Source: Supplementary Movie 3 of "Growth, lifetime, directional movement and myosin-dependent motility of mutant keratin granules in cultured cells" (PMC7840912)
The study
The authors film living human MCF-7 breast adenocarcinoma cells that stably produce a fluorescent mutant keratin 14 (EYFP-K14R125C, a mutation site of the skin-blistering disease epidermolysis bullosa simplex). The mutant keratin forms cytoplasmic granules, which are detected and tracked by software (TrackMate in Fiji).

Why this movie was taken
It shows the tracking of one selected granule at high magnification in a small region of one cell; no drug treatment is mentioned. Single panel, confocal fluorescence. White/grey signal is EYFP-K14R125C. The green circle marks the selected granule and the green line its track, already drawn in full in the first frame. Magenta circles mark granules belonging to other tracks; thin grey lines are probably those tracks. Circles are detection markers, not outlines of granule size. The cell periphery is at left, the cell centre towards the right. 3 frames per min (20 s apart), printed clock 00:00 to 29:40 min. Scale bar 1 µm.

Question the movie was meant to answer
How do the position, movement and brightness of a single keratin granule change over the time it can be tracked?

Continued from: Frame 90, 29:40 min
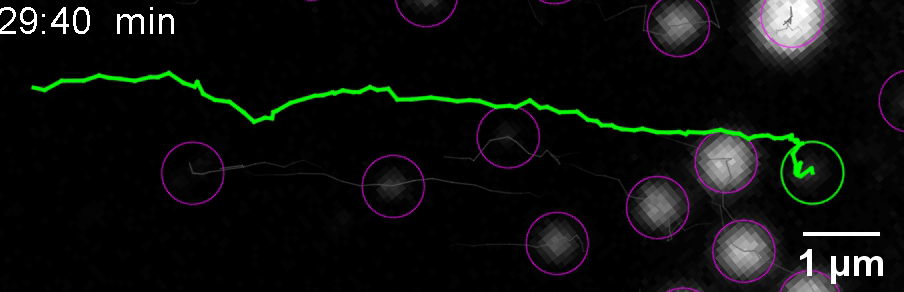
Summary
In this MCF-7 cell, mutant keratin 14 collects into granules that move inward, exchange material and eventually fade. The likely carrier is retrograde actin flow, which was not labelled here; in keratinocytes with another K14 R125 mutation, disrupting actin nearly halts inward particle movement (PMC7177522). The selected granule starts barely detectable at the peripheral end of its track. It travels about 10 µm inward by 24:40, at roughly 0.4 µm/min overall, with a near-stall at a kink between about 06:40 and 07:20. It gains EYFP-K14R125C almost continuously without visible fusion, slowly at first and then faster, to about a quarter of its peak by 12:00 and three quarters by 18:20, which favours subunit addition. Its signal plateaus from about 21:00 to 24:40, when its transport stops, then falls from about 25:00 to roughly a tenth of peak at 29:40. Other granules grow partly by coalescence (04:00, 07:00, 08:20, 13:20, 21:20, 27:00, 28:20), usually when unequal speeds bring them together. Faint granules keep appearing on the peripheral side as inner ones fade, including bodies made by fusion. Together this fits peripheral assembly and central dissolution.

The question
The movie answers this clearly for position and movement, and well for brightness. The granule's motion is directed inward but uneven (00:00 to 24:40), and then becomes nearly static with small sideways shifts (26:00 to 29:40). Its brightness is very low at 00:00, already several times higher at 06:40, obvious at 12:00, maximal around 23:40, lower by about an eighth at 26:00 and almost gone at 29:40. Its loss begins just after arrest, but other granules fade while still moving (02:20 to 03:00, 06:40 to 08:00, 14:20 to 16:40), so arrest is not required. Neighbours brighten during the decline, which argues against bleaching or a whole-field focus shift, and the parent recording projects five focal planes covering most granule signal, so exit from focus is unlikely though not strictly excluded. The track's start and end still mark detection limits. An unfused neighbour repeats the same rise and fall (brightest near 16:40, gone soon after 23:00), so the pattern is not unique to one granule.

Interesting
First, size and fusion do not protect a granule. One of the brightest granules at 00:00 is gone by 03:20, the body fused at 13:20 fades by 16:40, and an earlier fusion product at the lower border fades by about 16:00. Yet at 29:40 a very bright, recently fused body persists at the same depth as the dissolving selected granule, so position alone does not set the moment of loss. Confidence is moderate that fused bodies can dissolve and low on what triggers it. FRAP on growing and fading granules, with a phosphorylation reporter, would test it.

Second, fused granules round up within about 20-60 s, yet other pairs approach closely and stay separate for minutes. The keratin may be loosely bonded and able to rearrange, with fusion needing sustained contact. Confidence is moderate for coalescence and low for liquid-like material. Super-resolution imaging and FRAP of half a granule would test it.

Third, the selected granule stalls at the kink, and a later granule is held beside it until about 17:00. A persistent attachment site is possible. Confidence is low, as two events could be chance. Imaging actin, adhesions and endogenous keratin, then perturbing each, would test it.

